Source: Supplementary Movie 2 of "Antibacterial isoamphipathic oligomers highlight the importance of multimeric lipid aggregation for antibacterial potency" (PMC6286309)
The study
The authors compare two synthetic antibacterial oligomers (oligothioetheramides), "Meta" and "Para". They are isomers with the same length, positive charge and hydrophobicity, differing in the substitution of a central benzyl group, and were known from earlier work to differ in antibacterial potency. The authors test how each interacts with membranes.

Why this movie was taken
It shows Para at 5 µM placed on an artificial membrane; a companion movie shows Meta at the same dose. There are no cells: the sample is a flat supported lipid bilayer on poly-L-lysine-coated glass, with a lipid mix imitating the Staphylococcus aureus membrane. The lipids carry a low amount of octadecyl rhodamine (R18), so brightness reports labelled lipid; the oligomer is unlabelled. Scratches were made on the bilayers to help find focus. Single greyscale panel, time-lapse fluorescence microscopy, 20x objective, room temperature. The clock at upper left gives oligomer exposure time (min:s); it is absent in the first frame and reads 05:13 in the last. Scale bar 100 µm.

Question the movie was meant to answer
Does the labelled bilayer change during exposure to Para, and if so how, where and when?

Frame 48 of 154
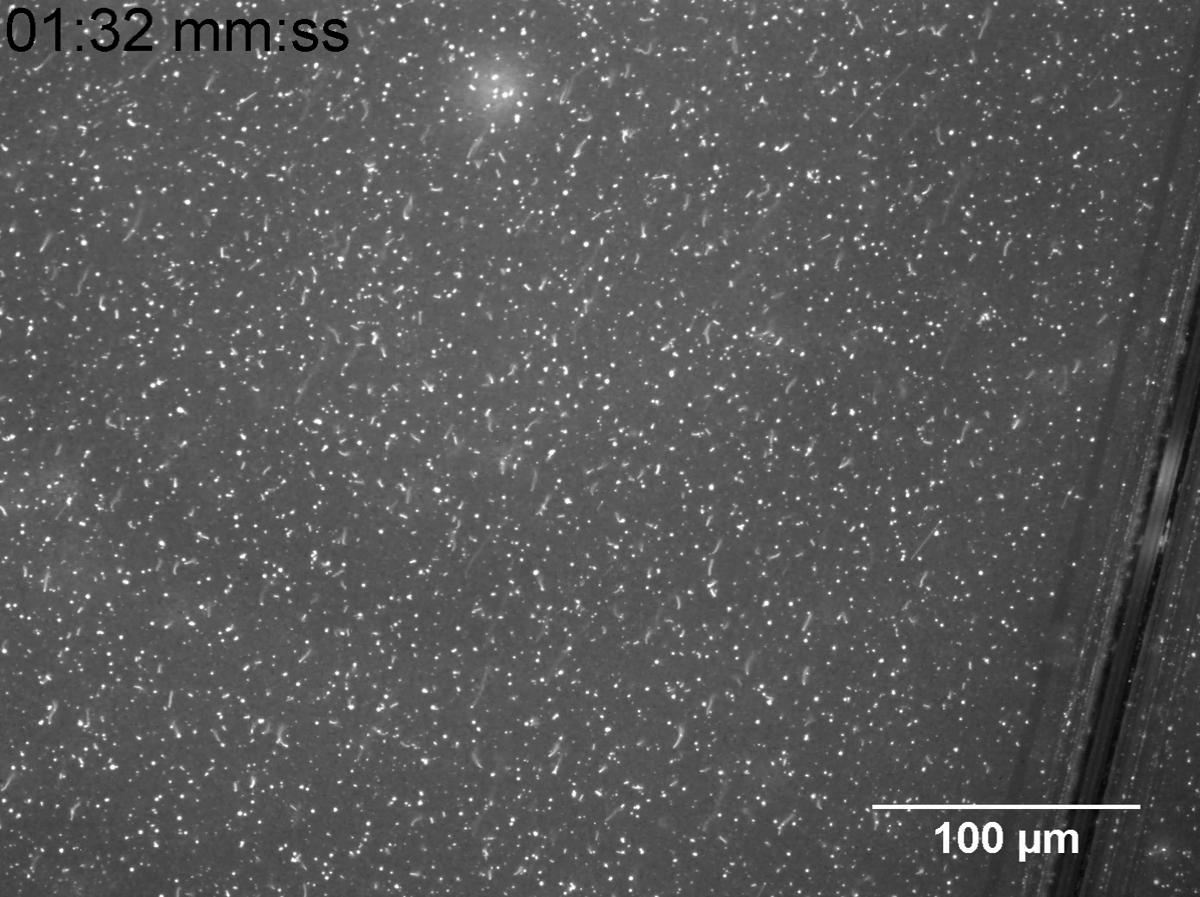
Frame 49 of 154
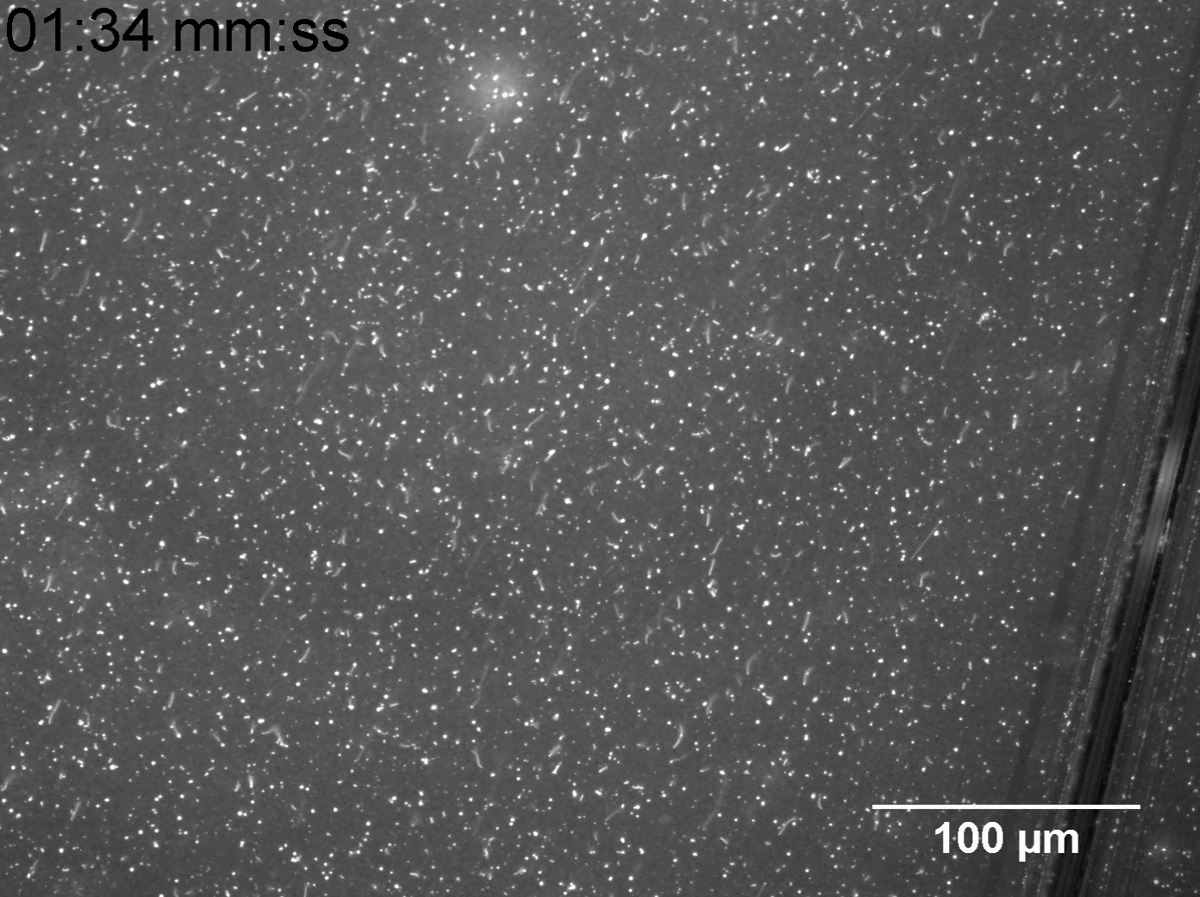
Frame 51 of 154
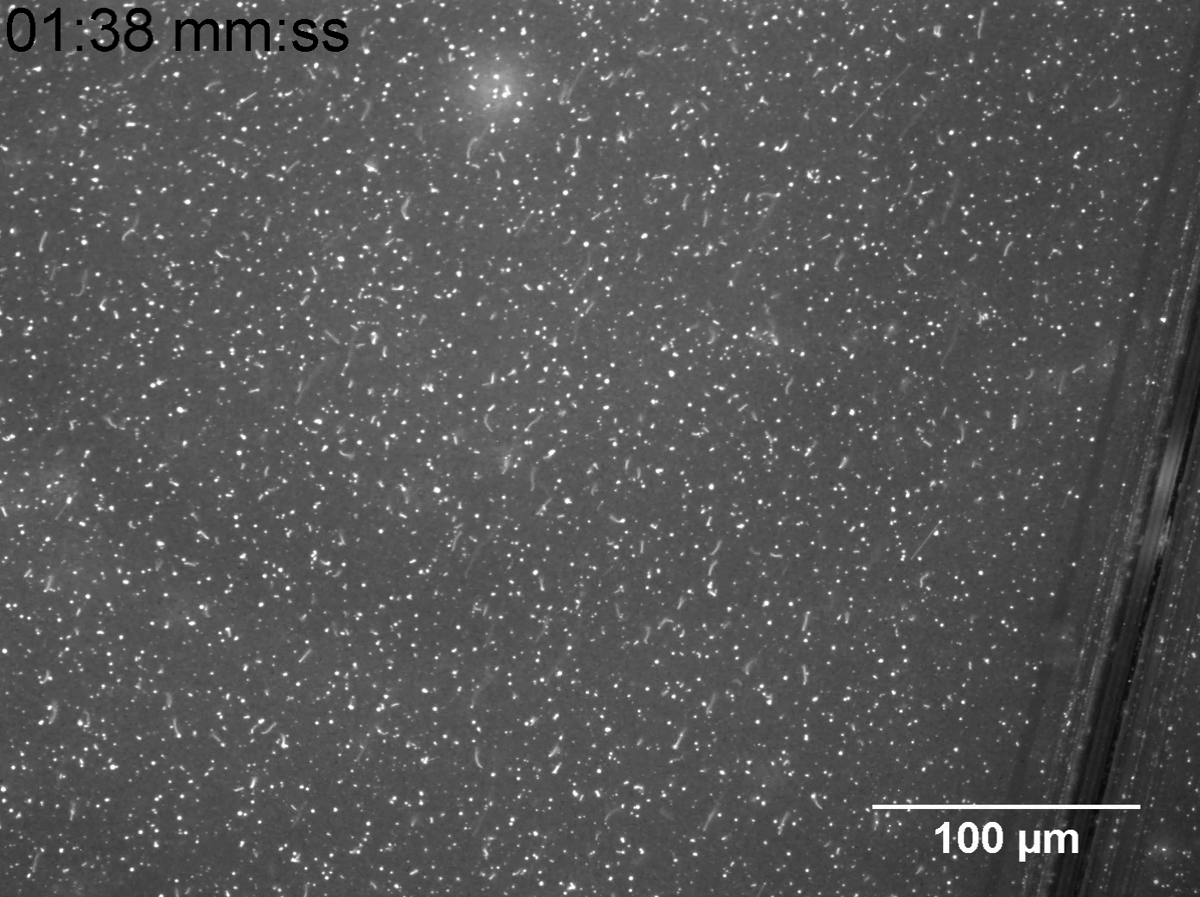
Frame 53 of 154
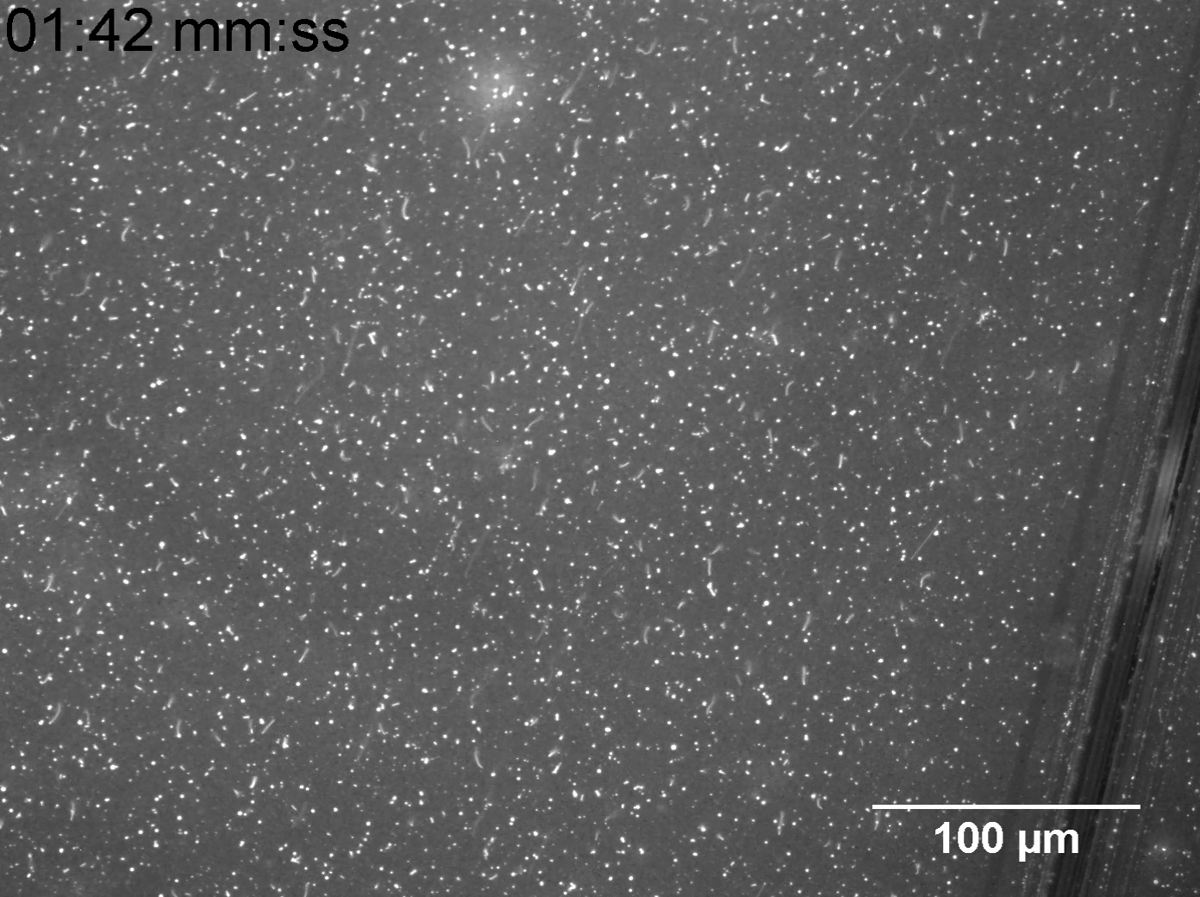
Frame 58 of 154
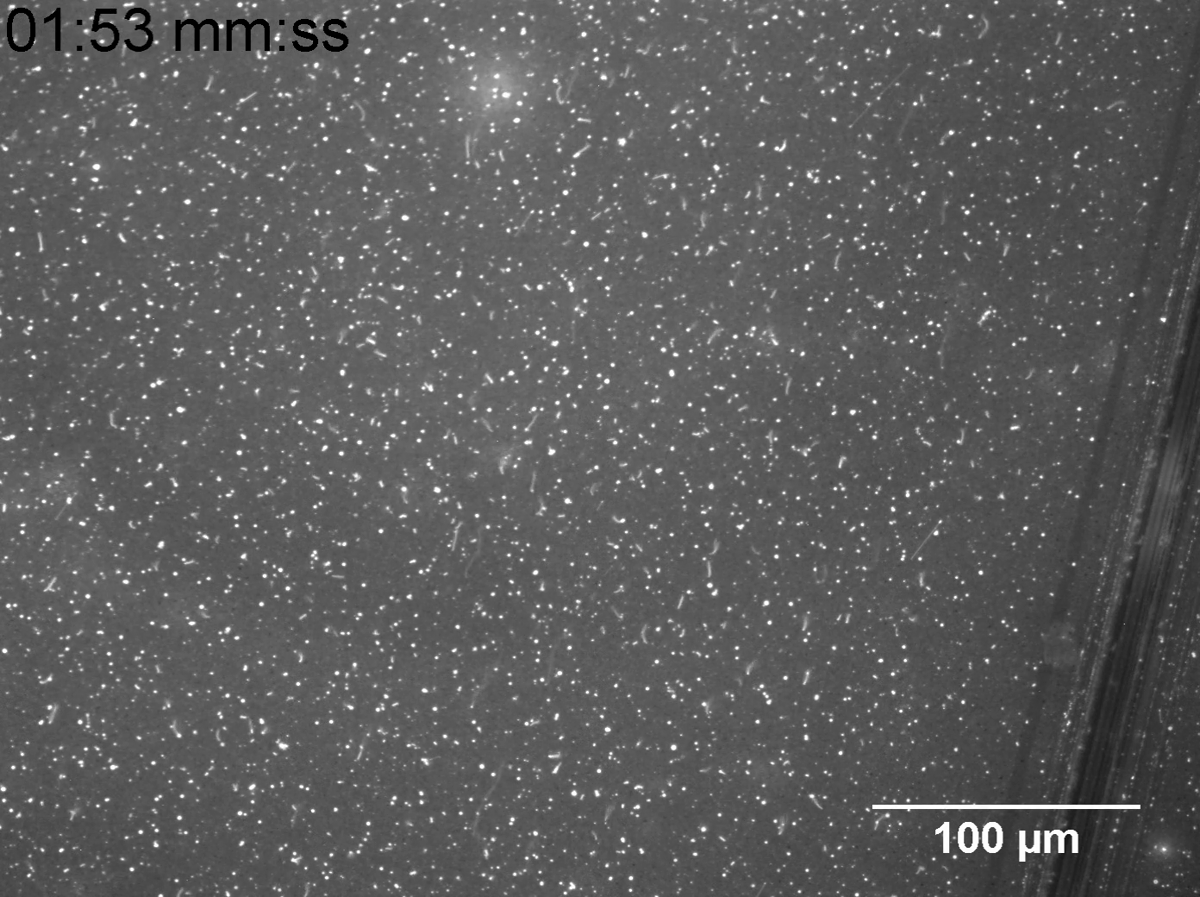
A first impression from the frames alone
Tiny dark specks form gradually during exposure, then persist without widening or merging. Seen: specks about 1.3 µm across, near the resolution limit, deepen from about 01:30 and are distinct by 02:28, before the focus sharpens at 03:31. They then stay of similar size. Inference: they may be small holes or thinned spots left as lipid moves into protrusions. A hole in a fluid sheet should close or grow unless something holds its rim, so their stability suggests pinning to the glass or rim stabilisation by Para. This may be a membrane-damaging effect separate from tubulation.

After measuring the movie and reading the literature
Tiny dark spots deepen in a treated membrane
In one artificial membrane treated with an antibacterial oligomer, 206 tiny fixed dark spots deepened over about three minutes as surface tubes shrank, but a second membrane with a different dye did not do this, so whether they are holes is unknown.

Two limits come first. New dark specks appear in 1 of 3 movies, and the second Para movie, with Texas Red in place of R18, does not show them. Nothing available tests whether they are holes.

In the R18 Para movie the specks are real. At 269 fixed sites, 206 of them strong, the sheet darkens slowly: near 2% until about frame 50, past 6% around frame 61 (~01:59, strong sites), about 16% by frame 139, while random sites stay flat. Split halves of the frames agree, and the same camera pixels in the other movies show nothing. Specks deepen while the image softens, and the refocus near frame 104 hardly alters their integrated missing signal.

The first description needs correcting. At 1.3-1.4 µm the specks are barely broader than small puncta, so their real size is unknown. Missing signal rose by about half after the refocus and levelled near 04:35; 8% of strong sites then became shallower. A faint dip marked these places before Para, absent at eight offset controls, but it hardly predicts final depth. They are scattered at random, unrelated to former tubes or puncta; a rise in density toward the scratch is weak (p=0.037, one field).

In this movie tubes peak near frame 39 and decline as specks begin, and the scratch fills over frames 30-65. This is timing, not cause. In the Meta movie tubes last longer, and there are 0 sites below -8% with 87% recovery of injected specks; yet the printed 10-minute still of that field shows specks by eye. That argues against a Para-only effect. Against a general link with tubes, the Texas Red movie loses its tubes and fills its scratch, but its shallow dark texture was there before Para and did not deepen. Dye and individual bilayer cannot be separated, with one bilayer each. A washed bilayer at one hour shows none obvious.

Small holes or lipid-poor spots remain the leading reading, at about 45%; R18-excluding or quenching spots are close behind.

The paper, in the text and figures opened, describes bright aggregates and lipid loss and says pore formation was not directly observed. The nearest known work, on fatty acids, describes dark patches emerging as tubes aggregate (PMC10253994); holes made by peptides are known by AFM (PMC8465339). What is left as new is modest: fixed, sub-resolution specks with measured, focus-robust growth in one bilayer. AFM or a bare-glass dye, with both labels on sister bilayers, would decide.

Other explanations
1. R18-specific effect (dye exclusion from lipid/oligomer domains, or local quenching): ~35%. For: no new specks with Texas Red. Against: labelled oligomer was seen only on bright aggregates (Fig. 4b, a check, after wash, attenuated activity). Dye and bilayer batch are confounded: 1 bilayer per condition.
2. Peculiarity of this bilayer or its coating: ~15%. For: 1 of 3 movies, faint dips before Para. Against: specks by eye in the Meta still.
3. Old defects merely revealed: <5% alone. Deficit grows several-fold and early depth does not predict it.
4. Focus, ringing or camera pattern: <3%. Focus-robust deficit; same pixels in the other movies show nothing (+0.007, +0.002).
5. Para-specific rim stabilisation: unsupported, untestable here; 1 Meta still shows specks.

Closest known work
PMC10253994 (relevant passages opened), nearest: fatty acids on a fluorescent supported bilayer make tubules that aggregate while 'small dark patches started to emerge in the background'. Same: tubes, then dark patches. Differs: other agents, far higher dose under flow, patches of various sizes. Left as new: fixed sub-resolution specks followed one by one, with focus-robust growth and plateau, in 1 bilayer.
PMC8465339 (passages opened): AFM, antimicrobial peptides open holes in egg PC and indolicidin's refill. Differs: no fluorescence, no tubes.
PMC10672887, PMC12735085, PMC5102442: search abstracts only; peptide remodelling or holes, and pinning in ruptures.

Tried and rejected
Enrichment at former tubes or puncta: none. Regular spacing: none. Focus, camera pattern: rejected. Apparent halving of lipid at frame 5-6: likely display rescaling, scratch floor ~70 to ~2. Movie 3 stacked average gave 258 shallow dark sites below -6% (84 per 10^4 µm², equal to Movie 2 at that threshold); split-half and early frames show a reproducible texture already present before Para (-0.133 in frames 1-3, -0.104 late), not new specks. Movie 1: 11 shallow sites (-0.09), weak in frames 1-3 (-0.010) but steady since frames 60-70; too few to interpret, could be a few early specks. Equally reproducible bright texture occurs in all three. A check returned nothing and was redone. Counting specks in the stills was not possible (PDF not in sandbox).

